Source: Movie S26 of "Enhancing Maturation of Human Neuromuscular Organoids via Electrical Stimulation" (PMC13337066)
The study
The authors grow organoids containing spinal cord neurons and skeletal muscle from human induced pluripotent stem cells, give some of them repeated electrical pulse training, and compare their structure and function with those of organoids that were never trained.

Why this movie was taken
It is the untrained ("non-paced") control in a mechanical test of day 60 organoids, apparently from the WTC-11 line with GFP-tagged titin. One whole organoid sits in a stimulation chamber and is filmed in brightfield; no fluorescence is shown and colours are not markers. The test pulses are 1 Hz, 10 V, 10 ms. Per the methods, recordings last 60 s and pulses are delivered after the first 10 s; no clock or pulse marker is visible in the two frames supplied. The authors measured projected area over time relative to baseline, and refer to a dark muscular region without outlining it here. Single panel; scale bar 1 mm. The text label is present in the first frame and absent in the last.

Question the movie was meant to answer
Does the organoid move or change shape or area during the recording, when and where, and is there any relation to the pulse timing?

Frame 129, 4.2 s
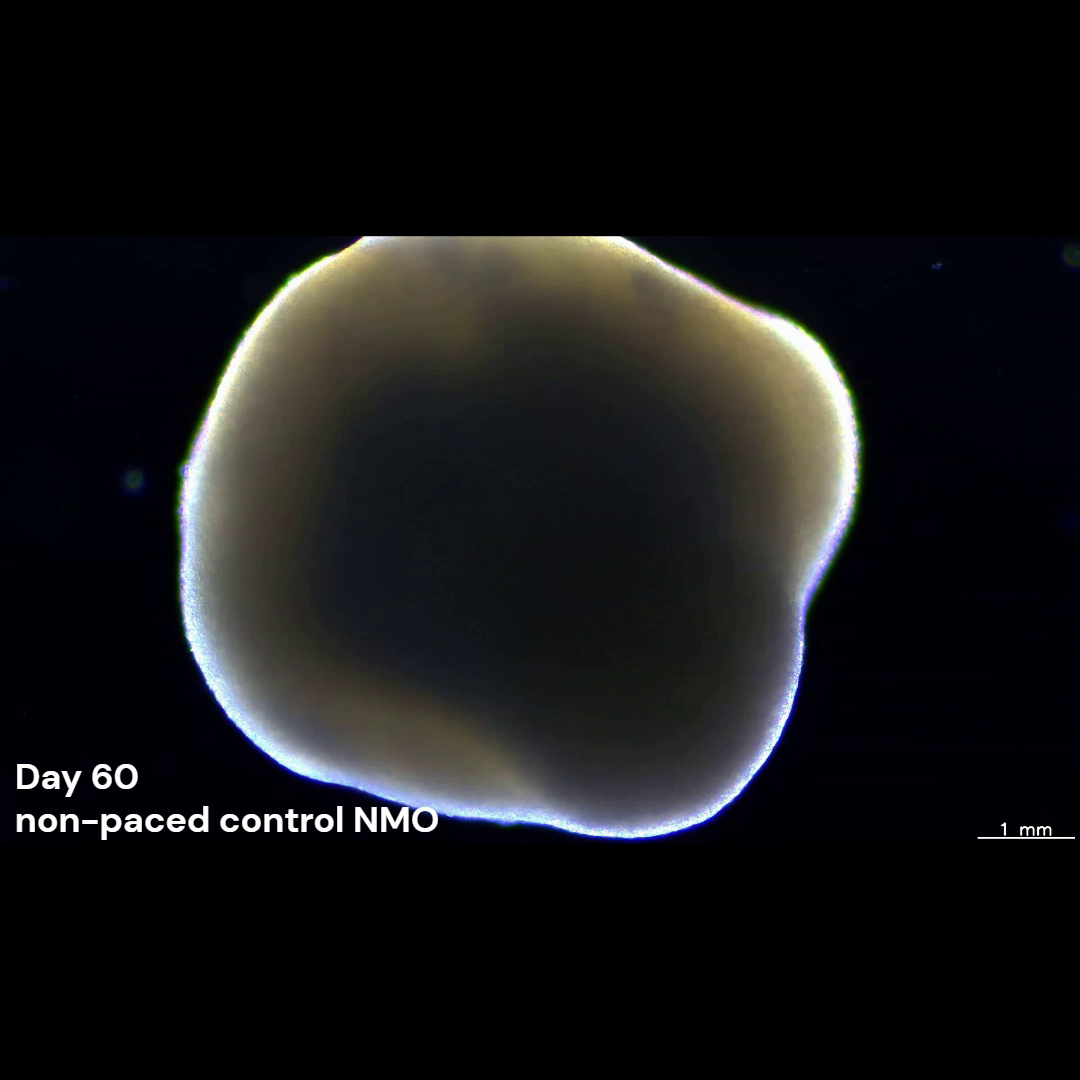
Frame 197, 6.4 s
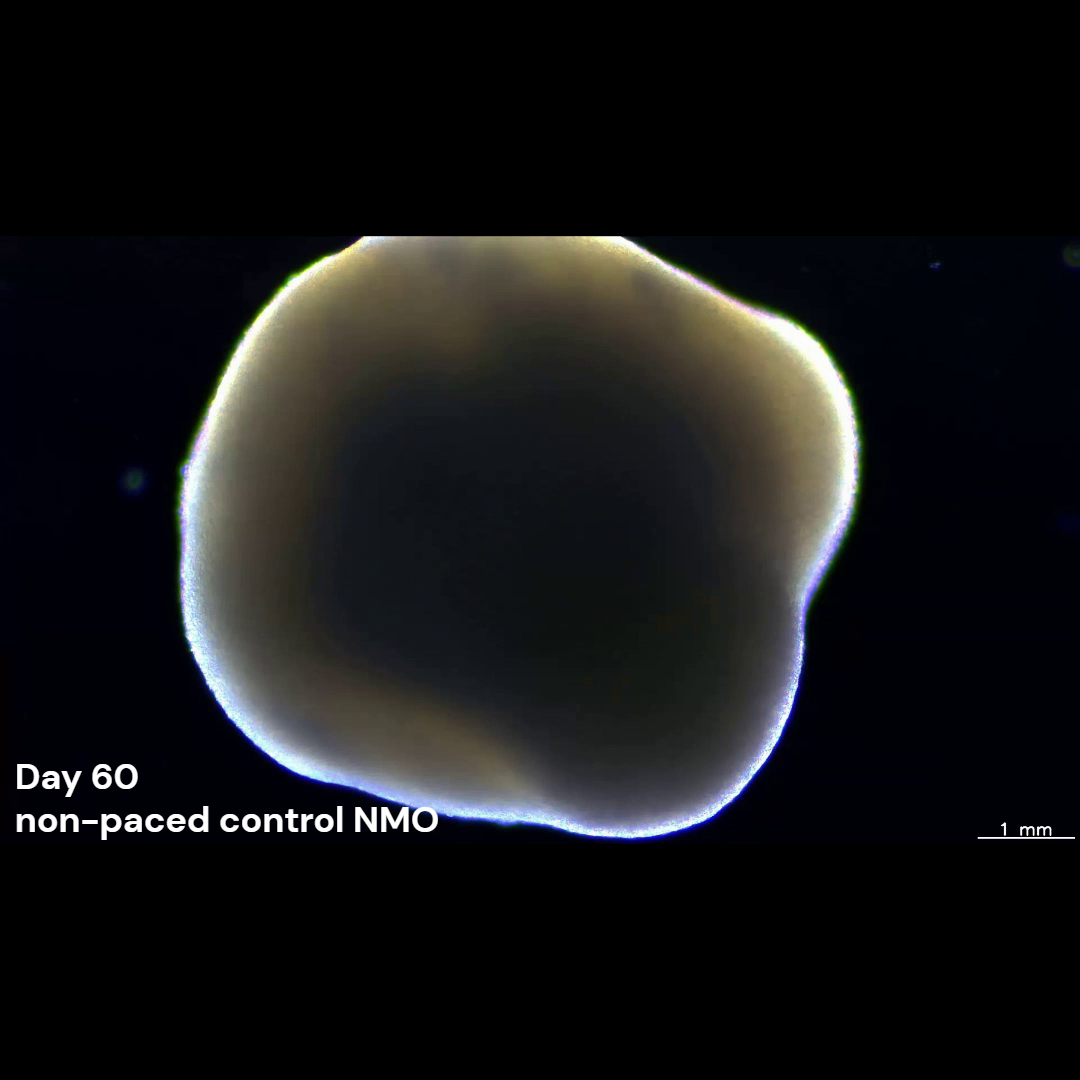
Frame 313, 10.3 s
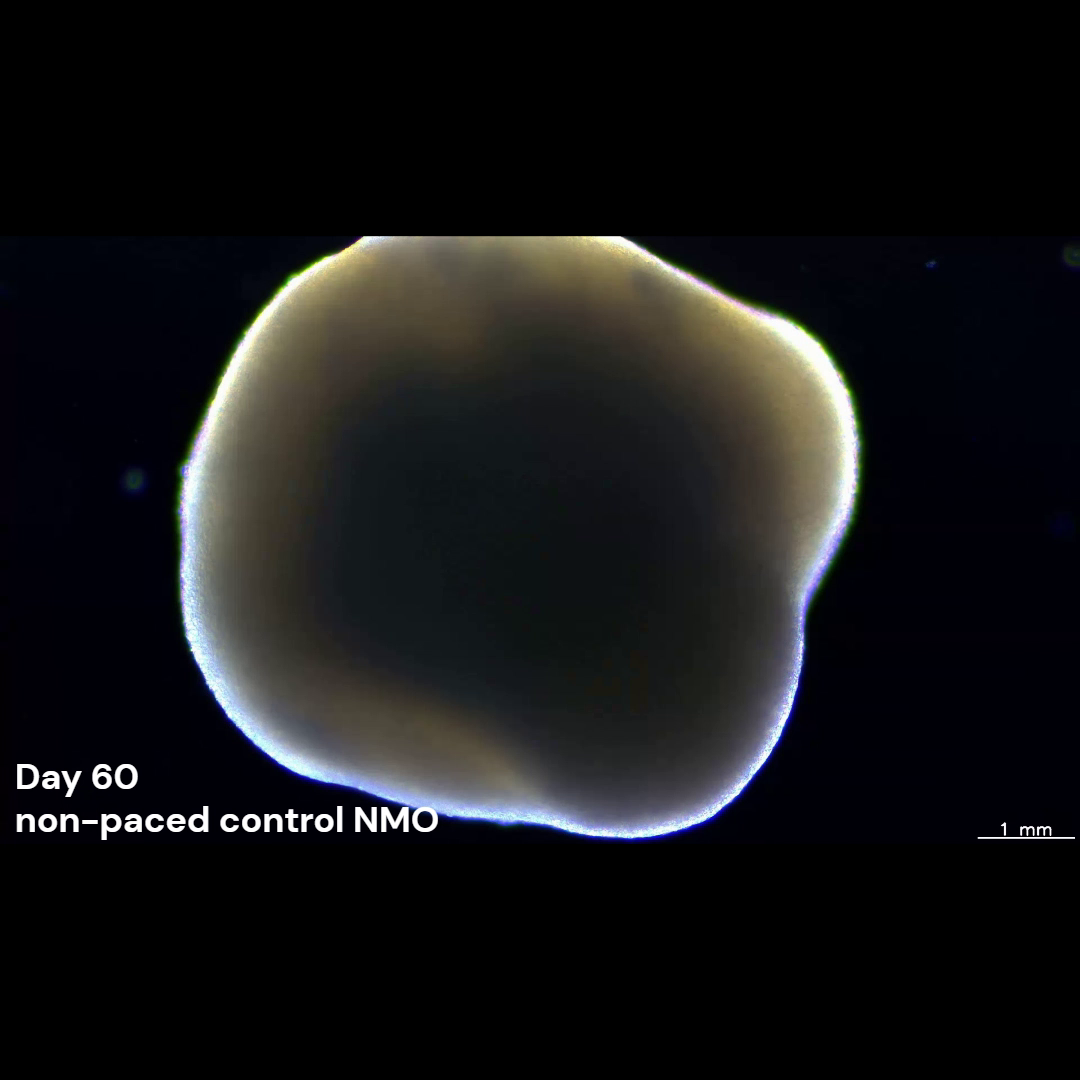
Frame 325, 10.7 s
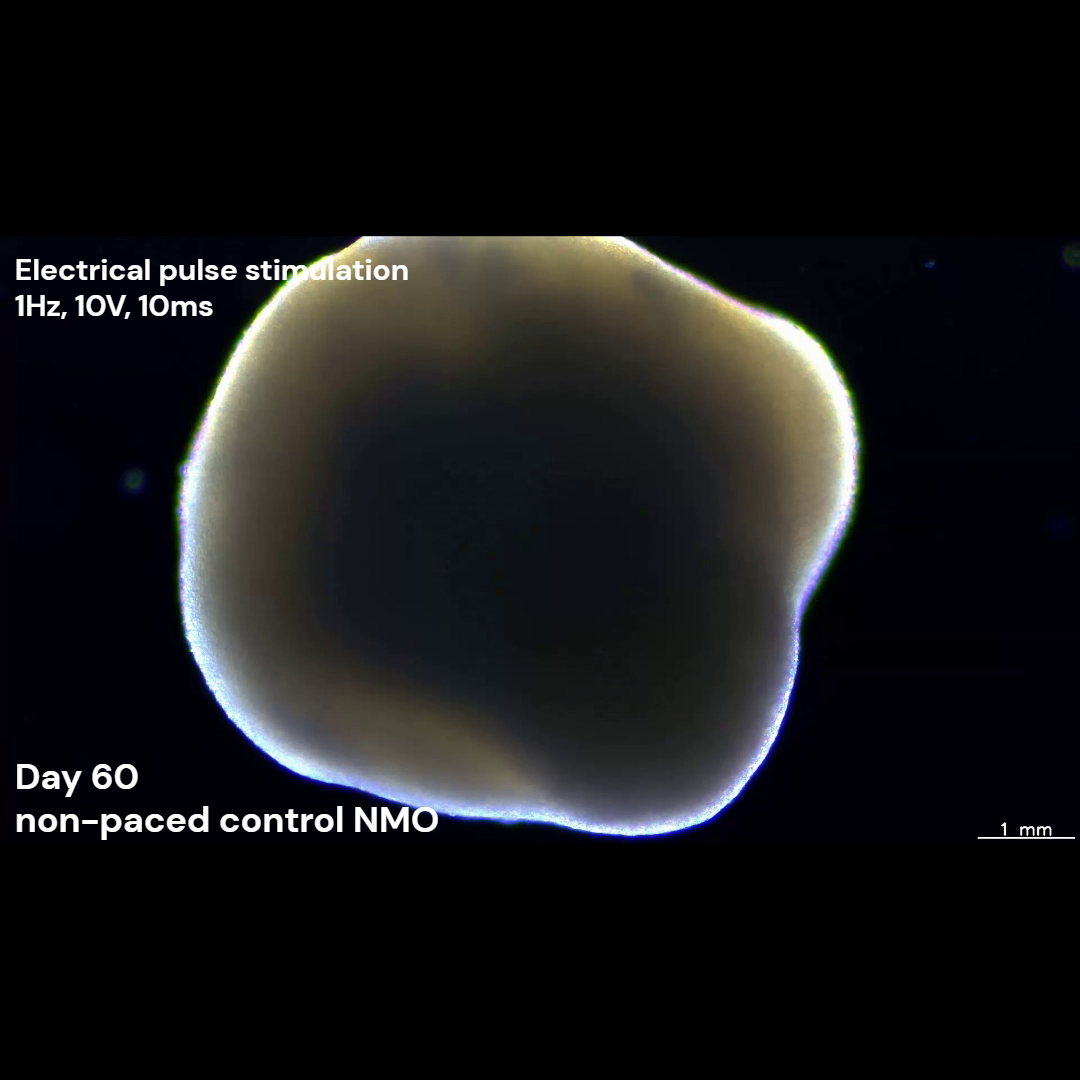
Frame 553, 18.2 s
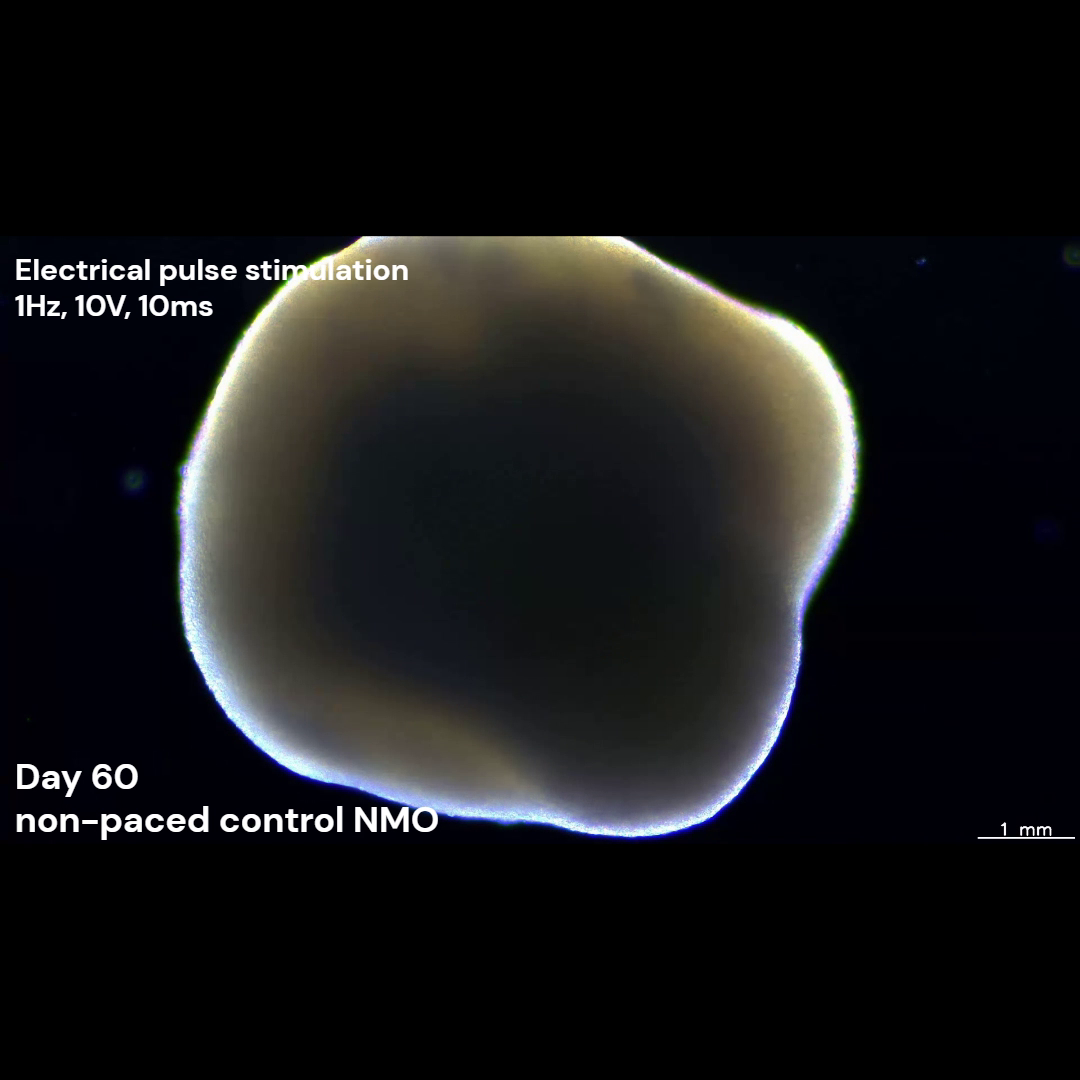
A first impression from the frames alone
The first contraction after rest is a different kind of event: two to five times larger and slower to peak than any later twitch. The notes measure a first pull that starts near 10.4 s and peaks near 50 µm at 10.9 s, about 0.5 s later. Later twitches are about 15-20 µm, then about 10 µm, and peak in 0.3-0.4 s. A change in size and rise time between the first and second response is too abrupt for ordinary fatigue. Inference: the first pulse may set off a burst in a rested spinal network, so motor neurons fire several times and the muscle gives a short fused contraction; that network would then be depressed or refractory at 1 Hz, leaving single directly evoked twitches. Alternatives are a fuller calcium store after rest, several pulses or a switch-on transient from the stimulator, or first-stretch softening of the tissue. The background offers no explanation.

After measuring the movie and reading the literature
First twitch looks big because muscle barely re-relaxes
In this one organoid the first contraction looks several times larger than later ones mainly because it starts from full rest, whereas the tissue is still about two-thirds contracted when the next pulse arrives and the second pulse brings it back to 95% of the first peak.

Two tests that would settle the cause could not be run: a rested first pulse under synaptic block, and a stimulator record. What follows concerns size and timing only.

The first pull is real. The flank is still until frame 313, moves by frame 317 and is 48 µm in at 10.92 s. Foot to peak, later twitches are 11-17 µm and then 8-9 µm, so the reader's size ratio holds.

The argument built on it does not. Change between the first and second response was called too abrupt for an ordinary cause. But the tissue has not relaxed when the second pulse arrives: the flank is still 34.7 µm in, and it goes to 45.7 µm, 95% of the first peak. Peaks then fall gradually to about 22 µm. The abrupt change is in the starting point. Removing whole-body shift lowers the values by a third and leaves the pattern.

In 3 of 3 tracked movies the second peak is at least 95% of the first (S26, S27, S28). Equal twitches added together would overshoot every one of these, so responses approach a ceiling or later pulses add less. All 5 other movies stay displaced from rest between pulses, although three were measured only by image difference.

Evidence against my reading: the first event in S26 is rounder and lasts one sample or more longer. Giving the first pulse its own gain (1.23) improves the fit within that event from 3.43 to 2.51 µm rms, though overall only from 1.51 to 1.39. In S6, also untrained, the first response is a broad plateau, which could be nearly fused pulses or a burst. The model fits S27 and S28 poorly. At the S27 site the displacement is almost all body shift, so relaxation of muscle is not what is seen there. Summed edge motion rises in S27 and S28 at onset, opposite to S26, on partial outlines.

The best reading for S26 is incomplete relaxation at 1 Hz, with a slow early decline. The nearest opened precedent is sag in unfused contractions of isolated muscle, where early twitches are longest and later shorten (PMC5358005); twitch size depending on starting level is also known (PMC5021327). A network burst is not excluded. The S11 curare section cannot decide, since pacing starts at frame 241 and curare appears at 916, and its dose differs between text and supplement.

By its legend, Figure S21c plots area from onset and peak strain uses the first peak. I saw no figure; all three attempts were refused. Inferred: first-peak strain and later twitch size are not comparable at 1 Hz.

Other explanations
1. Burst from a rested spinal network giving a short fused contraction (first reader): about 10%. For: longer first event in S26 and broad first response in S6 (both untrained); fitted first gain 1.23; a contraction before pacing in S6 (about frames 265-313). Against: second peak at least 95% of the first in 3 of 3 tracked movies; no slower first rise in S27 or S28; small bumps on the S6 plateau are also what nearly fused pulses would give. Undecided by drug: the paper says curare did not abolish evoked contractions, but in S11 pacing starts at frame 241 and curare appears at 916. Dose is 10 µM in the text, 10 nM in the supplement.
2. Fuller calcium release after rest, or early muscle depression/sag: about 50% as a contributor to the slow decline and longer first event. Untested (no calcium record).
3. Switch-on transient or several pulses: about 5%. No stimulator record. Later responses keep a 0.99 s period and the first rise is single at 0.13 s sampling.
4. Slip to a new resting place or first-stretch softening: about 30% as a contributor to the raised foot. It is the main component at the S27 site; in S26 it explains about one third.
5. Caption, splice or focus artefact: about 2%. Caption regions were masked and margins move in different directions. Rivals 2 and 4 can act together with the main explanation.

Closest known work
Nearest: PMC5358005 (opened), sag in unfused tetani of isolated mouse muscle: twitches are longest at first, shorten during the train and the peak declines, with a muscle-intrinsic cause argued. Same: longer early contraction, declining peaks in a partly fused train. Differs: isometric force, adult muscle, higher rates.
PMC5021327 (opened), rat motor units: successive twitches in an unfused tetanus are not equal and depend on the force level at which each starts. Same: increment depends on starting level. Differs: force, tissue, rate.
PMC9745484 (opened), human engineered muscle: single twitches at 1 Hz, faster (107 ms to peak, 146 ms half relaxation); no first-twitch effect in the passages read.
PMC10730704 and PMC3534077: search openings only.
Left as new: only that this occurs at 1 Hz in a human neuromuscular organoid.

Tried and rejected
Equal-twitch linear addition: rejected in S26 (65-83 µm predicted, 46 observed; also above observed second peaks in S27 and S28). Rigid shift as the whole cause: rejected in S26 and S28, not in S27. Saturating pulse model: usable only in S26. Normalised-shape plots for S27 and S28: spoiled by outliers. Partial-outline area: not used. S11 as a drug test of the first pulse: not possible. Tests needed but not available: all frames, stimulator record, relaxation after pacing stops, first pulse under block.

